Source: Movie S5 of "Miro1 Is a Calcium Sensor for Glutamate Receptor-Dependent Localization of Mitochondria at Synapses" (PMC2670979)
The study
The authors film mitochondria in dendrites of cultured rat hippocampal neurons and test what Miro1 does in their transport. Miro1 is a protein of the outer mitochondrial membrane with two GTPase domains and two EF hands, which are calcium-binding motifs.

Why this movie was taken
It is one of a set comparing control neurons, neurons given normal Miro1 and neurons given Miro1 ΔEF, a version with both EF hands mutated (E208K and E328K). This one shows a dendrite of a Miro1 ΔEF neuron. The bright signal, shown here in grey, is mtdsred2, a red fluorescent protein targeted to mitochondria. Live confocal imaging, one image every 2 s. Two periods were filmed: -3 to -1 min and 10 to 12 min relative to the start of glutamate (30 µM, with 1 µM glycine), so there is a time gap between them. A text card labels the 'before glutamate' part. Single narrow strip; scale bar 10 µm. No clock is visible in the frames checked; playback frames may not match acquired images one to one.

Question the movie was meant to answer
How do mitochondria in a dendrite expressing Miro1 ΔEF behave before and after glutamate?

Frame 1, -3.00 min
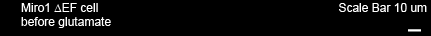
The system is a dendrite of a cultured rat hippocampal neuron and the mitochondria it distributes along its length, which supply ATP and take up calcium near synapses. From other work, Miro1 sits in the outer mitochondrial membrane and connects the organelle, through TRAK adaptors, to kinesin-1 and dynein. Dendritic microtubules have mixed polarity, so either motor can carry cargo toward or away from the soma, and at any moment many mitochondria are stationary.

Glutamate, with glycine as the NMDA-receptor co-agonist, should depolarise the neuron and let calcium into the dendrite. Miro1's EF hands are candidate sensors that could turn this rise into a stop signal, holding mitochondria where demand is high. This neuron expresses Miro1 ΔEF, whose E208K and E328K mutations should impair calcium binding. If the EF hands mediate arrest, its mitochondria should keep moving in glutamate; if calcium stops them another way, such as ATP depletion or depolarisation of the mitochondria, they should still halt. Endogenous Miro is probably also present and could blunt the effect.

The label places the neuron before glutamate, so calcium is presumably at rest. This opening frame is only a title card: no mtdsred2-labelled mitochondria are visible, so their arrangement and baseline motility cannot yet be judged.

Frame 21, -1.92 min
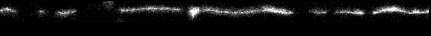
The Miro1 ΔEF dendrite keeps its mitochondria as a chain of mostly elongated organelles along the shaft, with stretches between them that hold few or none. mtdsred2 fills long, gently curved threads, with shorter pieces in between. By the card's scale bar the longest threads span tens of micrometres, so some are probably several mitochondria end to end, unresolved from one another. The compact bright body at one end of a long thread could be overlapping mitochondria or one turned out of the shaft's line. A faint patch beside the shaft may lie out of focus.

Elongated mitochondria are usual in dendrites. In other cell types, Miro expression at resting calcium also favours elongation, but one frame without a control cannot show an effect here. The gaps leave room for movement along the microtubules, and the short pieces are the likeliest travellers. Because the earlier frame showed no mitochondria, motility cannot yet be judged; this arrangement is the reference.

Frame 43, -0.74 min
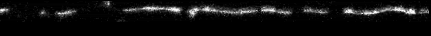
Before glutamate, the Miro1 ΔEF dendrite transports some mitochondria while anchoring others. A small mitochondrion leaves the facing end of the long thread beyond the compact body, crosses the neighbouring stretch and joins the nearer short piece by about -1.2 min, covering some 15 µm by the card's bar within a few images, as expected of a motor-driven run. The other short piece slides a few micrometres until it abuts the long thread at one end of the segment, and it stays there; fusion is possible in both cases, but a shared matrix marker cannot prove it. The two small mitochondria near the other end hardly move.

The compact body briefly bridges to the adjacent thread, then a gap reopens, leaving the body dimmer and the thread's tip brighter. Probably a mitochondrion left the cluster for the thread, in the opposite direction to those two moves, though transient fusion or a focus change could contribute. A break opening in the long thread beyond supports several mitochondria end to end, or fission.

Transport therefore runs both ways, as mixed-polarity microtubules allow, and losing EF-hand calcium binding does not abolish resting motility.

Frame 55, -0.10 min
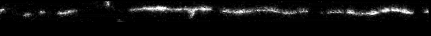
Mitochondria in the Miro1 ΔEF dendrite, presumably still before glutamate, travel both ways and exchange partners. A small mitochondrion leaves the one at the far end of the segment, runs to a nearly stationary small neighbour, pauses against it, then backs away. Such a reversal could come from kinesin and dynein competing on the same organelle, or from a switch to an oppositely oriented microtubule.

The short piece between the two threads separates into halves that leave in opposite directions, one reaching each neighbour. This supports the earlier idea that it included a second organelle, though fission remains possible. Meanwhile the long thread bridges to the compact body, which stays in place, and the thread beyond it breaks; its far part then closes the next gap. Opposing pulls on anchored and moving portions could drive this, but fusion and fission cannot be told from contact and separation.

This is active resting transport, giving a baseline for any arrest in glutamate.

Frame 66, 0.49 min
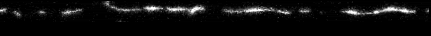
The Miro1 ΔEF dendrite keeps moving its mitochondria, with the thread that runs up to the compact body now extending away from that body, toward the faint patch beside the shaft. Its tip advances steadily by about 15 µm, thinning as it goes, until by about 0.44 min it meets the patch, which now looks like a hook at the thread's end. Its rear end, beyond the compact body, follows over a shorter distance, and a dense portion inside the thread slides the same way, while the body hardly moves. Motors probably pull the tip and the dense portion past an anchored site; the breaks that then open within the thread could be organelles sliding apart, or fission.

Along the next thread, a short mitochondrion becomes separate, mostly because the thread's end withdraws from it. The short piece beyond merges with the last thread, whose end then also recedes, widening the empty stretch. The small wanderer at the opposite end of the segment jitters back and forth with a net retreat of several micrometres, while the neighbour it had visited stays put.

No filming spanned glutamate addition, so the time label passing zero does not mark its onset. This is presumably still baseline and says nothing yet about calcium-induced arrest.

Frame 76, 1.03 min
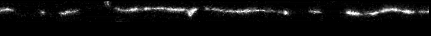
The Miro1 ΔEF dendrite keeps redistributing its mitochondria in short, reversible steps. The small wanderer completes its return to the mitochondrion at the segment's far end, while the neighbour it had visited stays put. The separated short mitochondrion approaches the thread it came from, swings back and forth, then moves toward the last thread, as expected if opposing motors compete or it changes microtubule.

At the compact body, the break in the long thread closes and a lobe bulges sideways, nearly separating before drawing back into a looped, then V-shaped form. This could be a mitochondrion buckling or turning under opposing pulls, or two overlapping ones sliding. A fragment then detaches from its other side and meets the advancing end of the next thread, probably a transfer between clusters, although fusion is unproven. The long thread's hooked end is left behind, perhaps anchored, perhaps a separate organelle.

Nothing here marks the switch to glutamate, so persistent motility cannot yet be read as resistance to calcium.

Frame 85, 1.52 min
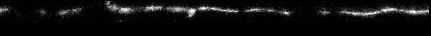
The Miro1 ΔEF dendrite still moves some mitochondria while others hold their place, and the contrast now shows within one thread. The thread beyond the compact body creeps toward it, reaching it by about 1.25 min while thinning midway, and then splits there by about 1.30 min: its near half stays with the body, while its far end has not moved. Motors pulling one part against an anchored remainder would do this, either by fission or by drawing apart two organelles joined end to end.

The first long thread extends back to the hooked end it had left, which has hardly moved, so that hook was probably an anchored site. The dense portion that has been sliding along this thread since before 0 min now nears the hook, a slow, sustained run of tens of micrometres, unlike the quick hops of small mitochondria. The thread also grows dimmer and patchy with a new break, though defocus may exaggerate this. The short mitochondrion keeps drifting toward the last thread, whose end reaches out to meet it, and that thread joins the piece at the segment's end. The two small mitochondria near the opposite end barely move.

This probably remains baseline, since no transition to glutamate is visible.

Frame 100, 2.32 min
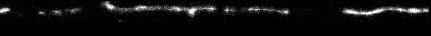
The Miro1 ΔEF dendrite still moves selected mitochondria between anchored ones. The short mitochondrion travels steadily to the last thread and docks by about 2.05 min; the joined end then pulls back slightly, so the empty stretch behind it widens. Tight apposition or fusion would look alike.

In the first long thread, a dense portion lingers near the hook, then after about 2 min slides toward the compact body, closing the next gap and leaving a dim link behind. The hook does not follow, which supports its being anchored. This portion is probably one mitochondrion moving past or along a thinner one, though matrix redistributing within a single organelle is possible. Past the compact body, the adjoining thread's end retracts a little, then splits off a short piece. Near the opposite end, one small mitochondrion separates into two, by fission or by parting of a touching pair.

The thread's earlier dimming largely recovers, so it was mostly defocus. Positions carry over without a jump, so this is probably still baseline.

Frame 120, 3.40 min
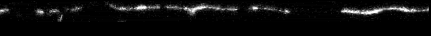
The Miro1 ΔEF dendrite now sends a mitochondrion that looked fixed on a long run. The dense hook at the end of the first long thread straightens into a thin, dim arch whose front enters the empty stretch from about 2.4 min and whose rear clears the hook site by about 2.6 min. It reaches the neighbouring mitochondrion, which is longer for a few images; a front then emerges on that neighbour's other side and turns off the shaft as an oblique mitochondrion by 3.18 min, some 35 µm from the start by the card's bar. This is probably one organelle sliding past its neighbour into a side branch, though a handover by fusion and fission would look alike, and a brief loss of focus near 2.97 min hides part of it. The hook was therefore only temporarily held, contrary to my earlier reading.

A small mitochondrion emerges from the one at the segment's far end, pauses, then crosses in the opposite direction to join the next mitochondrion by about 3.24 min. The piece that split off beyond the compact body is reached again by its parent thread; the last thread's tip reaches out, detaches and is reabsorbed. The V-shaped compact body stays put.

Positions remain continuous, so this is probably still baseline.

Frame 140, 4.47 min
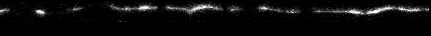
The Miro1 ΔEF dendrite continues two-way transport, now narrowing the empty stretch from both sides. The last thread steadily feeds a thin leading end into it, with a pause around 3.77-4.10 min. From about 4 min the piece opposite moves toward it, both ends advancing together, which means translocation rather than stretching. Within the last thread, a dense portion also slides toward the gap, leaving a dimmer stretch behind. Motors probably pull the leading end while heavier mitochondria follow or slide past one another.

Past the compact body, which keeps its place, the short piece separates again by 3.77 min, so its rejoining was reversible contact or brief fusion. Near the opposite end, two small mitochondria meet and contract into one dense body, by overlap or fusion. The oblique mitochondrion that came off the shaft beside them briefly links back to its neighbour, then withdraws sideways from view by about 4.4 min, probably continuing into a branch.

With positions continuous and no visible switch, this is probably still baseline.

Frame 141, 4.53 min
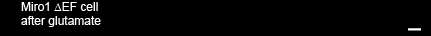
The Miro1 ΔEF neuron is now in its glutamate period: the "after glutamate" card confirms that all the motility described so far was baseline, so the earlier "probably" can be dropped. No mitochondria are visible on the card itself. By the stated protocol, filming resumes about 10 min after glutamate and glycine were added, whatever the running time label says, so the onset of the response and any early, transient arrest go unseen.

By then, NMDA- and AMPA-receptor activation has presumably raised dendritic calcium for minutes. In other work on neurons, such calcium loads stop mitochondria, and strong ones also depolarise, round and fragment them. If the EF hands are the main brake, two-way movement like the baseline should persist here; a general halt would point to another route, such as energy failure, or to endogenous Miro. Positions will have changed over the gap, so individual mitochondria may not be traceable across it.

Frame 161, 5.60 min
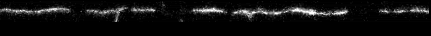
About 10 min into glutamate, the Miro1 ΔEF dendrite still holds mostly elongated mitochondria, so any calcium load has not visibly rounded or broken up its network. mtdsred2 fills long threads and shorter rods, separated by stretches with few or none. Fine breaks along the threads may reflect the grainy signal rather than fission. This argues against severe excitotoxic swelling, in which neuronal mitochondria typically become round. It does not show that they remain energised, because mtdsred2 already in the matrix persists after depolarisation.

The landmarks show that this is the same stretch of dendrite, displaced lengthwise by about 43 µm. An oblique mitochondrion, a faint patch on the other side of the shaft and a small projection from the longest thread repeat the spacing, about 35 and 65 µm, of the baseline oblique mitochondrion, hook site and compact body. These are probably branch points, so the sites can be compared across the gap, although individual mitochondria cannot.

A single frame cannot reveal arrest or movement. It sets the reference for whether two-way transport continues, as expected if Miro1's EF hands are the main calcium brake.

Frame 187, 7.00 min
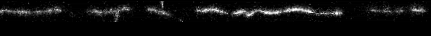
Mitochondria in the Miro1 ΔEF dendrite still move in both directions about 10 min into glutamate, so any calcium load present has not imposed a general arrest. A rod near the oblique mitochondrion holds still until about 6.7 min, then both its ends advance together into the empty stretch while its neighbours stay put. This is translocation, not stretching, and it suggests motors re-engaging after a pause. A thin mitochondrion extends into view beside its path, probably from a branch.

The thread at the other end of the segment draws its tip back by about 9 µm early on, and at about 6.6-6.7 min a dense spot runs outward along it. At the last thread, a small piece creeps toward the longest thread and separates from its partner, which then moves the opposite way, so at least this break was not just grain, though fission and parting of neighbours look alike. The longest thread's side projection draws back toward the shaft.

This fits EF hands acting as a calcium brake. In the study's companion movies, single control and normal-Miro1 dendrites also carry moving mitochondria before glutamate but are almost completely still in the same period afterwards. Calcium is not measured in any of them.

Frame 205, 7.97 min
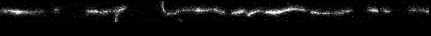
Mitochondria in the Miro1 ΔEF dendrite keep travelling both ways in glutamate, and the rod that mobilised earlier now completes its run. Both its ends advance away from the oblique mitochondrion until its front reaches the next thread by 7.97 min, so motors are carrying the whole organelle. As its rear passes the branch mouth, the thin mitochondrion there curves into the shaft and appears continuous with it, by contact or fusion.

At one end of the segment, a small piece leaves its thread and crosses the gap around 7.16-7.32 min. The oblique group's near end then lengthens slightly, so it may have received the piece. Later the same thread's tip is left behind as the rest recedes.

The longest thread's far part extends and separates by 7.97 min, while the piece beyond it divides and both halves shift toward it. Fission and parting of neighbours still look alike. The oblique mitochondrion and the side projection stay put, so transport remains selective, as at baseline.

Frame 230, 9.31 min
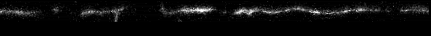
Mitochondria in the Miro1 ΔEF dendrite remain mobile in glutamate, mostly by short steps and changing contacts, with one quick crossing. Around 8.67-8.83 min a small, dim mitochondrion leaves the shaft beside the oblique mitochondrion and crosses the empty stretch to the branch mouth within about four images, too fast and directed for drift.

The rod and the thread it had reached now form one stretch, which abuts the longest thread from about 8.40 to 8.88 min, parts from it by 9.10 min and ends shorter and denser, probably because the two slide over each other or contract. The thin mitochondrion at the branch mouth withdraws from the shaft by 8.40 min and returns by about 9 min, so its earlier junction was reversible contact or brief fusion, though focus may contribute to its fading.

The separated far part of the longest thread bridges to the piece beyond by 8.88 min and to its parent by 9.10 min, forming an almost continuous chain. One half of the divided piece reverses away before this. The oblique mitochondrion and the left-behind tip stay put, so some anchoring survives. Mitochondria thus stay elongated and able to move, without visible swelling.

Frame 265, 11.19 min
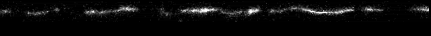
Even mitochondria that looked fixed in the Miro1 ΔEF dendrite now move, still in glutamate. The oblique mitochondrion withdraws into the shaft by 10.23 min, piling up at the junction, then re-extends at 10.87 min and is gone from there by 11.19 min. Meanwhile the adjoining arm advances into the empty stretch and becomes denser, so motors probably pulled the organelle into the shaft, although defocus could hide some of it. My earlier reading of it as anchored was therefore too strong.

Near the far end of the segment, a mitochondrion leaves the end group by 10.23 min, crosses the gap and joins a piece shed by the longest thread, by contact or fusion. That thread also breaks midway, and by 10.87 min its near end releases a piece that moves the opposite way, toward the largely stationary rod. At the other end, a separated piece nears the left-behind tip.

Two-way, selective transport therefore persists, consistent with a weakened calcium brake, though control neurons are needed to attribute this to the EF hands.

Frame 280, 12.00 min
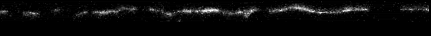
Mitochondria in the Miro1 ΔEF dendrite still run both ways when filming ends, about 12 min into glutamate. The dense portion that entered the shaft from the oblique position keeps moving along its thread to the tip; a small mitochondrion then parts from that tip by 11.62 min and reaches the group at the next branch mouth within a few images. This is probably one motor-driven run between two branch points, the reverse of the hook's run at baseline, although the organelle dims as it leaves and identity rests on continuity. Its source thread creeps the other way and sheds a piece from its far end by 12.00 min, by fission or parting.

The piece beyond the longest thread keeps travelling toward it, both ends shifting together, and by about 11.62 min no gap remains between them. The end group extends a little into the widened stretch. The piece that had neared the left-behind tip retreats, while the tip stays put. The short, dense mitochondrion at the longest thread's former projection opens again into a V with a stub off the shaft, probably dipping into a branch there, but does not travel.

Elongated shape and selective transport have thus persisted, as expected if EF-hand calcium binding is needed for arrest. Companion control and normal-Miro1 dendrites are nearly still at this stage, but calcium is not shown.

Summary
Dendritic mitochondria move when Miro1, working through adaptors, couples them to kinesin and dynein on mixed-polarity microtubules. In other work on cultured neurons, calcium binding to Miro's EF hands arrests this traffic in axons and dendrites (PMC4211407). Times here are frame labels; the protocol places filming at -3 to -1 and 10 to 12 min, with the glutamate card at 4.53 min.

Before glutamate (-1.92 to 4.47 min), the Miro1 ΔEF dendrite kept mostly elongated mitochondria and moved some of them both ways. A small mitochondrion visited a neighbour and returned (-0.10 to 1.03 min), a short one docked with the last thread (about 2.05 min), and an apparently fixed hook ran about 35 µm to another apparent branch point, where it turned off the shaft (2.38 to 3.18 min). The compact body, probably at a third branch point, largely held its place.

In glutamate (5.60 to 12.00 min), the same stretch was filmed, displaced by about 43 µm. A rod crossed an empty stretch (by 7.97 min), small mitochondria crossed gaps (7.16-7.38 and 8.67-8.83 min), and the oblique mitochondrion entered the shaft (about 11.0 min) and probably ran on to the next branch mouth (after 11.62 min). Mitochondria stayed elongated, and some still paused or stayed put.

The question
The movie answers the descriptive question clearly for this one dendrite: Miro1 ΔEF mitochondria move selectively and in both directions before glutamate, and still do so about 10 to 12 min after it. The strongest evidence is the hook's run at baseline and the rod's translocation and gap crossings in glutamate.

Companion movies supply the contrast. Over 40 images, the correlation of the mitochondrial pattern with itself rose from 0.65 before to 0.98 after glutamate in a control dendrite and from 0.41 to 0.96 with normal Miro1, meaning near standstill, but went from 0.62 to 0.48 here, with no sign of arrest. This fits a brake that needs EF-hand calcium binding. It remains one dendrite per condition, without calcium or the first 10 min of glutamate. Nor does it show how the brake works: in vitro, Miro1 binds TRAK1 independently of calcium (PMC10746525). Each period plays 120 images, which does not match 2 min at one image per 2 s, so speeds cannot be given and slower individual runs are not excluded.

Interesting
First, mitochondria repeatedly abut and part, as at the branch mouth (7.97 to 9.31 min). This could be brief fusion that exchanges contents, or simple docking. I am confident of the contacts but not of fusion; photoactivating a matrix marker in one mitochondrion and watching for transfer would distinguish them.

Second, apparent branch points look like conditional stopping places: the hook left one for another (2.38 to 3.18 min), and the oblique mitochondrion left its site the opposite way (about 11.0 to 11.7 min). Tethers such as syntaphilin, which stalls both motors in vitro (PMC10011603) but is known mainly from axons, or actin may release under motor pull. I am fairly sure of both departures, less so of unbroken identity; z-stacks with tether knockdown or actin disruption would test it.

Third, mitochondria stayed elongated in glutamate, whereas those in the companion control were short, compact bodies and those with normal Miro1 were mostly short rods. Miro1 is also reported to mediate calcium-induced shape change (PMC6798875), so ΔEF might uncouple shape as well as transport from calcium, or this neuron's calcium load may have been milder. I am sure of the shape but not the cause; imaging calcium and membrane potential alongside length in control, Miro1 and ΔEF neurons would separate these.

